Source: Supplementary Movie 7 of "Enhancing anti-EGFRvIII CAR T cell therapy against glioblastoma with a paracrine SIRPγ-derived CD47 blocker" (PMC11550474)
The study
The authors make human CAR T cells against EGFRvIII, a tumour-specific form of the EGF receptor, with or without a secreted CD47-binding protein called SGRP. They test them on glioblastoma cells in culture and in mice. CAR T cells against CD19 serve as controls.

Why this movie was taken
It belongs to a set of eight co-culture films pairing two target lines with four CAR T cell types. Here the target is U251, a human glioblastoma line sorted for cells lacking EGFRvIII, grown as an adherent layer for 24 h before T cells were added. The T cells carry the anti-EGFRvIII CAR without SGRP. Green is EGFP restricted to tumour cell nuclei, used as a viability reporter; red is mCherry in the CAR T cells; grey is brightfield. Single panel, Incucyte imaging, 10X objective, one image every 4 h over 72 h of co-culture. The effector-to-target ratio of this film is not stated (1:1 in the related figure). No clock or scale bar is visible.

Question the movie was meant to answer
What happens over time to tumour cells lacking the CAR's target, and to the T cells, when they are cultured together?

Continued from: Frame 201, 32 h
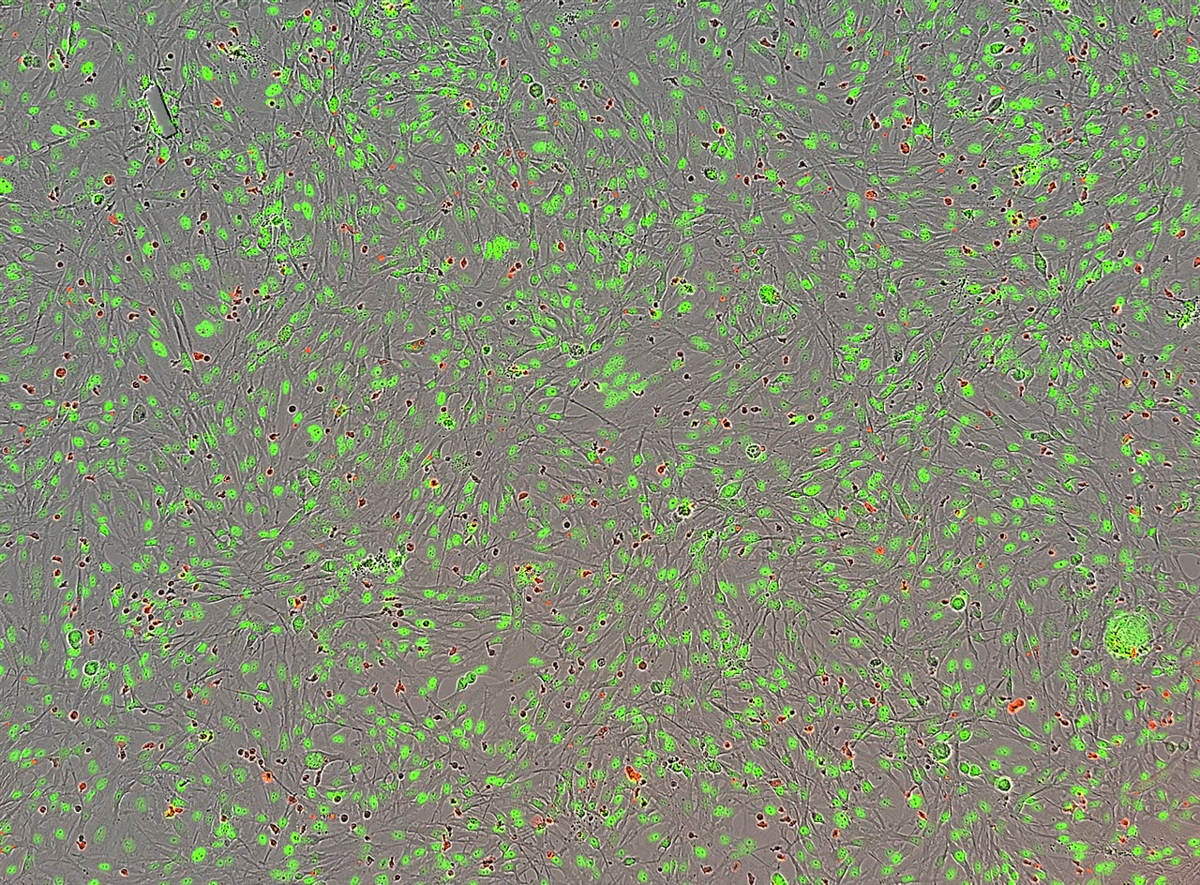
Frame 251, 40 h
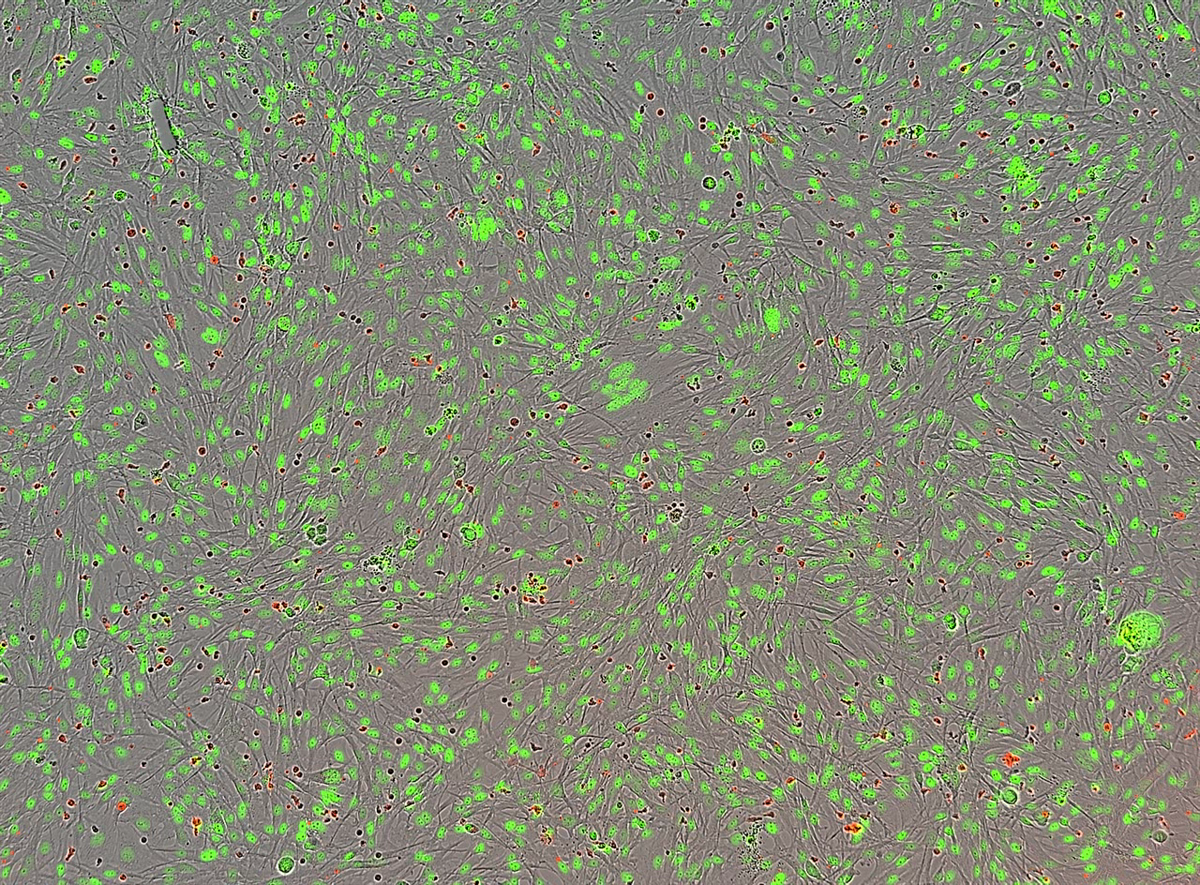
The U251 layer is now nearly continuous and still overwhelmingly EGFP-positive, so 40 h with these CAR T cells has not brought general killing. EGFP-positive nuclei peaked at about 36 h, at 1.6 to 1.9 times the starting number, and have stopped increasing. Rounded, mitotic-looking cells remain sparse, which fits crowding or spent medium restraining division, although some still appear among the streams.

Giant cells continue to differ. The broad disc near the right edge has kept its size since 28 h, with its many EGFP-positive bodies slightly brighter and bubbly material beside it by 40 h, so it is holding on but may be under stress. The one right of centre has smoothed into a compact, lobed nuclear mass, the one left of centre keeps its nuclear clump, and the central giant keeps its rows of nuclei. A separate vacuolated cell has stayed round throughout, too long for ordinary mitosis.

The loose T-cell gathering at lower left has largely dispersed. About seven T cells surround the granular giant below the centre, where a few have been since 8 h; it remains EGFP-positive, so contact this long is not the rapid killing expected of a CAR synapse. In the upper right, T cells pressed against a bright, still intact tumour cell at 36 h, and by 40 h it holds clear vacuoles, with its EGFP retained at one side. The order permits a contact-induced injury, but vacuolation is not death and could have another cause.

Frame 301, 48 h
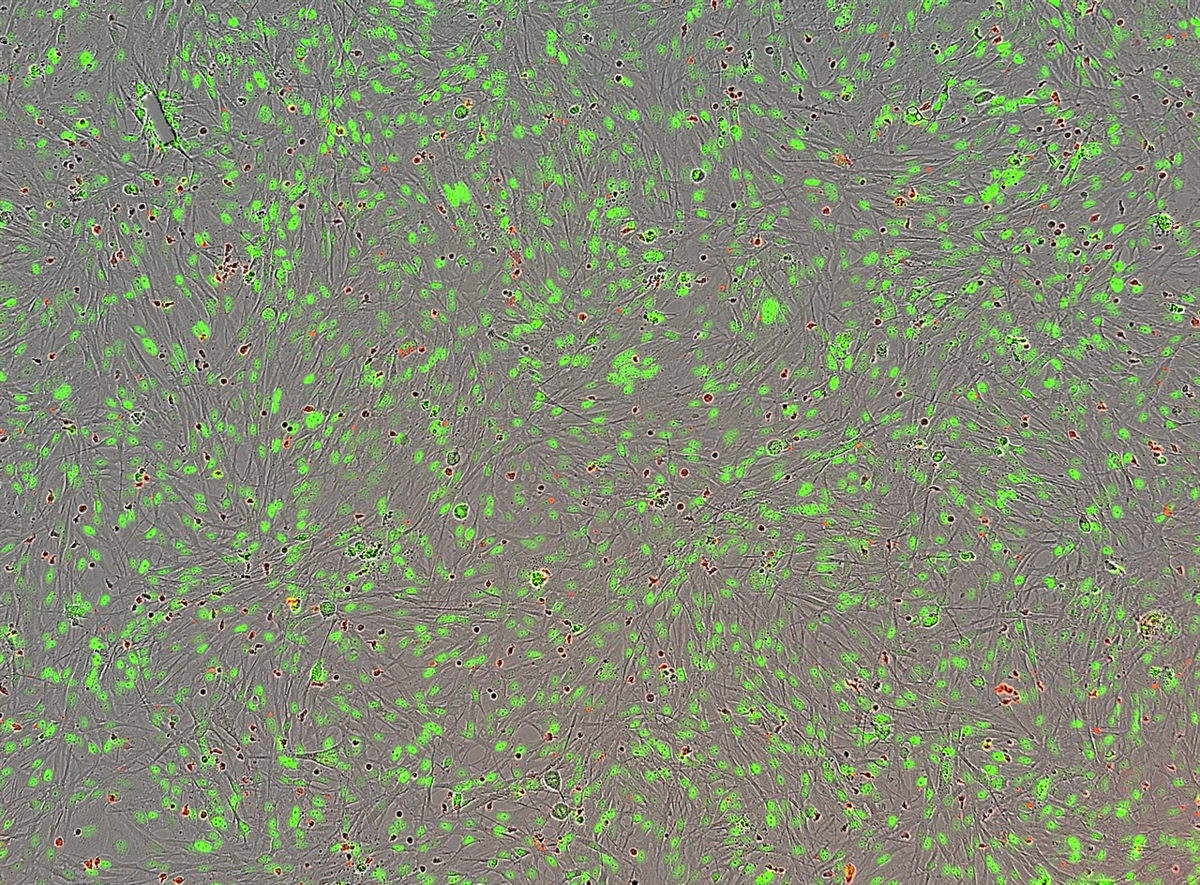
The giant U251 cell near the right edge has died. Between 40 and 44 h its EGFP-filled disc broke into speckles and lost most of its EGFP, and by 48 h only a small granular remnant with some mCherry-channel signal is left. The collapse followed a long rounding and a failed division, so mitotic catastrophe is a likely cause. A little mCherry signal has been on or in this cell since it was round at 16 h, however, so T-cell contact or an engulfed T cell came long before death and does not show who killed it.

The central giant survives but is reorganising: its nuclei have shifted from rows into a more compact, lobed cluster, probably as its cytoskeleton draws them together, and one mCherry-positive T cell now lies over them. T cells also touched its nuclei at 28 and 32 h without visible harm. Around it, the ordinary layer stays dense and EGFP-positive, with few rounded cells. One with a dark interior above the centre has stayed round for about 12 h, suggesting delayed mitosis or early death.

Below the centre, the flat granular giant that T cells had surrounded contracted between 40 and 44 h and is now a compact bright body. Local, slow killing is possible. The vacuolated cell in the upper right still keeps its EGFP. T cells elsewhere remain small and scattered, without expansion.

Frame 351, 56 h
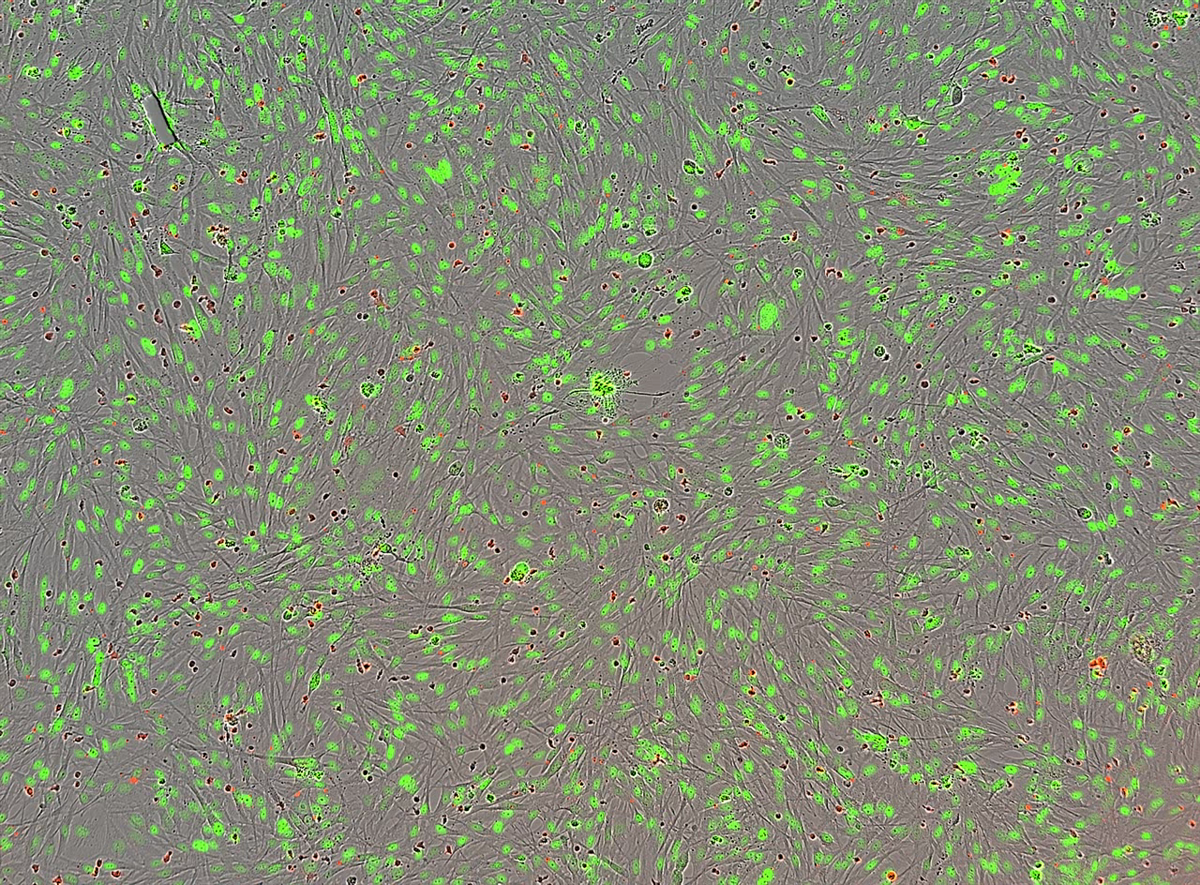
The central giant U251 cell has failed, and quickly. At 52 h its nuclei were still clustered in spread cytoplasm, but by 56 h it has contracted into a bright, ragged EGFP mass ringed by granules and blebs. A thin process, probably a retraction fibre, is still stretched across the bare patch beside it, as expected when cortical contraction pulls a large cell off its attachments. My 48 h reading of nuclear regrouping as reorganisation may instead have caught the start of this decline. T-cell contact preceded the collapse: an mCherry-positive T cell lay over the nuclei at 48 h and T-cell signal was still there at 52 h. The giant had survived similar contacts before, so stress from its abnormal genome is at least as plausible as T-cell killing.

The compact bright body below the centre is still EGFP-positive 8 h later and now bulges into a smooth, EGFP-filled lobe beside its granular part. Retained EGFP means its membrane has probably not ruptured, which weakens the case for rapid killing by the T cells against it. In the upper right, the vacuolated cell has lost its vacuoles and keeps bright EGFP, so it survived its T-cell contact. Elsewhere the layer stays dense, and the T cells remain small and scattered, without expansion, consistent with absent CAR engagement.

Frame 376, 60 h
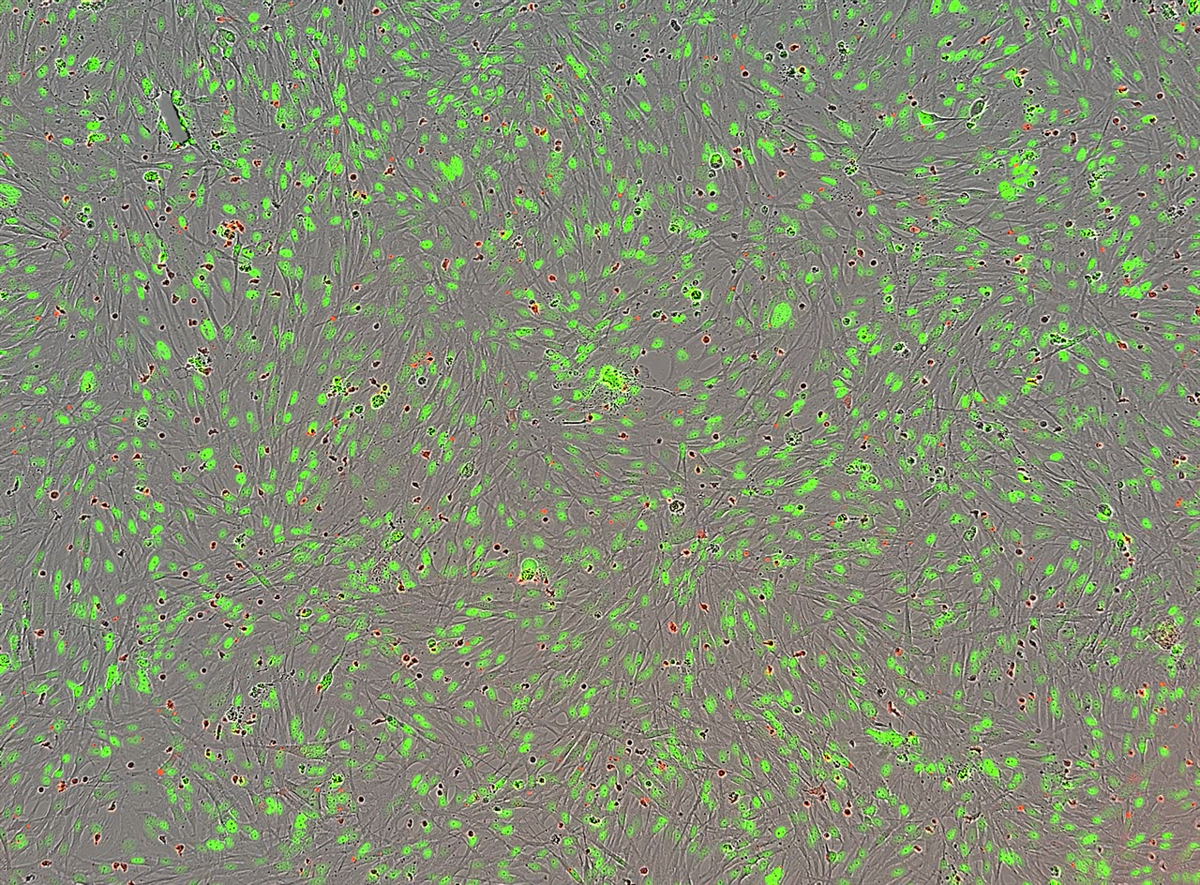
The U251 layer remains dense and EGFP-positive at 60 h, but small losses within it are accumulating: EGFP-positive nuclei are roughly a tenth below their 36 h peak. The contracted central giant has neither respread nor emptied: its ragged EGFP mass persists, still tethered by thin fibres, so collapse was fast but final death is slower. In the upper right, another dense nuclear cluster has loosened into separate lobes with granular bodies beside it, perhaps an early stage of the same decline. Nearby, the cell that was vacuolated from 40 to 52 h is now an angular, EGFP-filled body with a long process, so it has recovered attachment. A dim, oval cell with fibres at its ends, beside it, has kept that shape since about 32 h and is not a new loss. Scattered granules are more evident, probably apoptotic debris. Crowding, depleted medium or slow antigen-independent killing could each contribute.

The bright body below the centre keeps its swollen, EGFP-filled lobe, first seen at 56 h, with mCherry against it. A blister that still holds EGFP argues that the membrane is not yet broken, though T-cell involvement stays possible. One small T-cell group at upper left has tightened, but most T cells remain small and scattered, without the expansion expected of CAR engagement.

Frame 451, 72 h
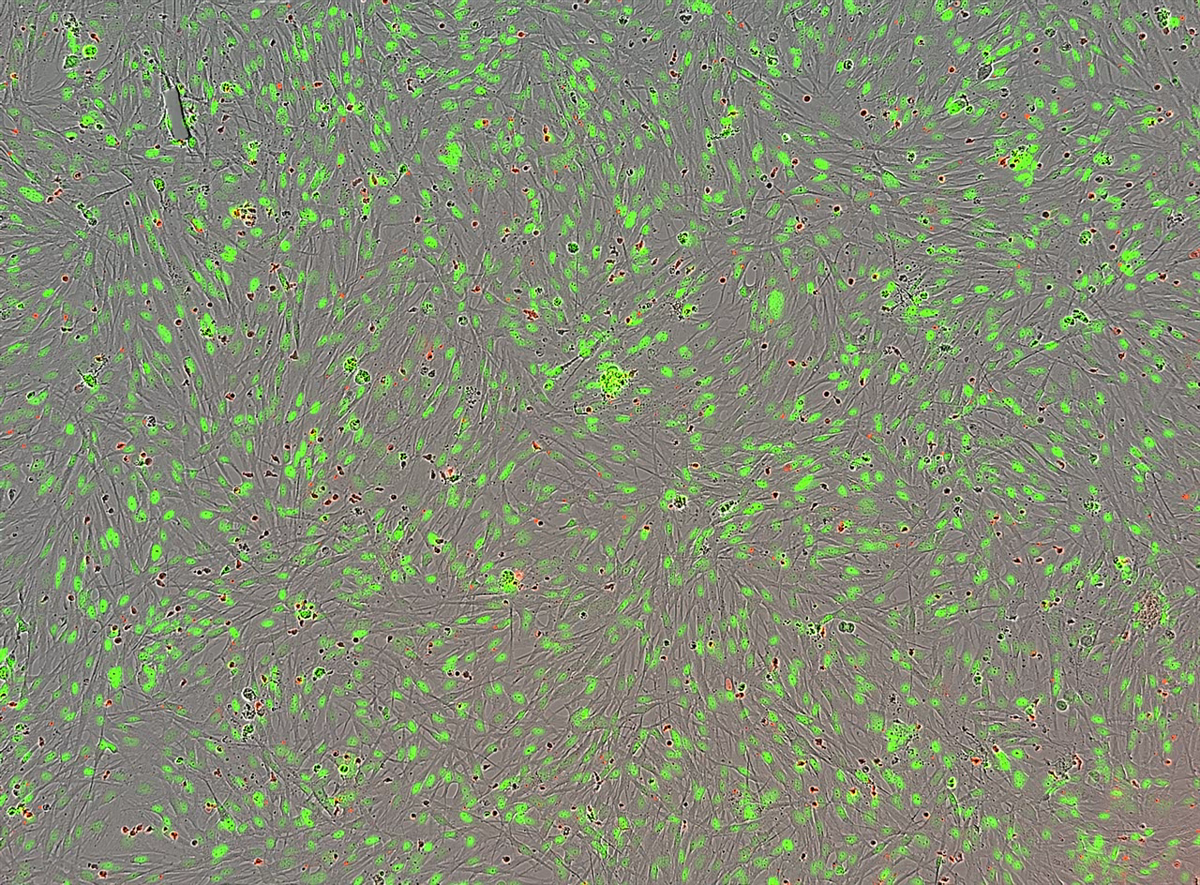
At the end of the 72 h co-culture, the U251 layer remains nearly continuous and mostly EGFP-positive, so these CAR T cells have not cleared antigen-negative tumour. EGFP-positive nuclei still number about 1.4 to 1.7 times those at 0 h, roughly a tenth below the 36 h peak.

The central giant cell has lost its tethering fibres and become a rounder, granular EGFP mass, while neighbours have spread into its bare patch. Its decline is therefore drawn out, and living cells close the space. The dense nuclear cluster in the upper right drew together at 64 h, then became partly granular, with a T cell touching it by 72 h; failure of an abnormal multinucleate cell remains likely. The other two giants that left mitosis undivided have both survived: the one right of centre keeps a smooth oval nuclear mass about 40 h after it flattened, and the one left of centre still holds its lobed clump. A failed division therefore need not be fatal within this film.

The bright body below the centre also keeps its EGFP. New speckled debris between streams and rounded bodies with T cells at lower left leave slow antigen-independent killing possible; separating it from crowding or spontaneous death needs a tumour-only control. The small upper-left T-cell group persists without growing. The rest stay scattered and are clearly fewer, with mCherry-positive area about half its 24 h value, the opposite of CAR-driven expansion.

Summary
An anti-EGFRvIII CAR T cell normally kills and expands once its receptor binds antigen. U251 cells sorted to lack EGFRvIII give the CAR nothing to bind, and here the tumour layer kept growing. EGFP-positive nuclei rose 1.6- to 1.9-fold from 0 to about 36 h, as cells spread across open patches and rounded cells with chromosome plates indicated division. Growth then stopped, and by 72 h nuclei were roughly a tenth below the peak. By 32 to 48 h the layer was nearly continuous, its elongated cells lay in parallel streams and fewer were rounded, probably because crowding or spent medium slowed division.

The T cells changed position between frames, as expected of scanning, but stayed small and mostly scattered, without growing clusters; by 72 h they were clearly fewer. Losses were local. Three multinucleate giants rounded by 12 to 16 h and respread undivided by 20 to 32 h. The one near the right edge held its size to 40 h and broke up by 48 h; the other two survived to 72 h. The central giant, flat from 4 h, collapsed between 52 and 56 h. Speckled debris became more evident after 60 h, yet most cells remained EGFP-positive.

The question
Tumour cells lacking EGFRvIII largely survived and filled the dish, while the T cells dispersed and dwindled. For the population the answer is clear. The EGFRvIII-positive film with these CAR T cells (Supplementary Movie 3) gives the contrast: about four-fifths of EGFP-positive nuclei are lost by 72 h and T cells gather into large clusters. Two cautions apply. The file for Supplementary Movie 5, labelled anti-CD19, is identical to this one, so at least one label is wrong. T cells here are also brighter in mCherry at 0 h than in the other anti-EGFRvIII films (Movies 3 and 8), closer to the anti-CD19 T cells of Movie 1. This hints at the control but cannot prove it. Supplementary Movie 6, labelled antigen-negative with anti-CD19 cells, shows wholesale killing, so labels in this set need checking. The film therefore shows tolerance without antigen, but cannot by itself show that anti-EGFRvIII cells are harmless to such targets.

It answers only partly whether there was antigen-independent killing. T cells touched the central giant before it collapsed and ringed the granular giant below the centre from 8 h until it contracted at 44 h. Another cell pressed by T cells became vacuolated at 40 h, yet recovered by 60 h. A tumour-only well would give the background death rate.

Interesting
First, giants may enter mitosis with all nuclei together, then fail to divide. Flat clusters became single EGFP-filled round cells, one round for at least 12 h and crossed by dark bands at 24 h. In oncogene-stressed fibroblasts, slippage after prolonged arrest makes multinucleate cells that often survive for days (PMC4562906), which matches two giants here. I am fairly confident of failed division, and doubt that it alone killed the others. Imaging labelled histone and tubulin every few minutes, with a caspase reporter and no T cells, would test both.

Second, the tumour cells aligned into streams as gaps closed, and net growth stopped near 36 h. Local alignment of the layer more than doubled from 0 to 72 h. Crowding may link alignment to slower division, but medium depletion could also slow it. The other U251 film (Movie 8) plateaus at the same time, so the cause is probably not peculiar to this well. Varying seeding density, with medium changes and EdU labelling, would separate them.

Third, the T cells became fewer. Small T-cell-like bodies fell by more than half from 0 to 72 h, and mCherry-positive area rose modestly to 24 h, then fell to about half. Lack of CAR signalling or survival cytokines could cause this, but so could detachment, dimming mCherry or concealment among tumour cells. I am confident of the fall in visible T cells, not of its cause. Flow cytometry with viability and division dyes, with and without IL-2 or antigen, would test it.

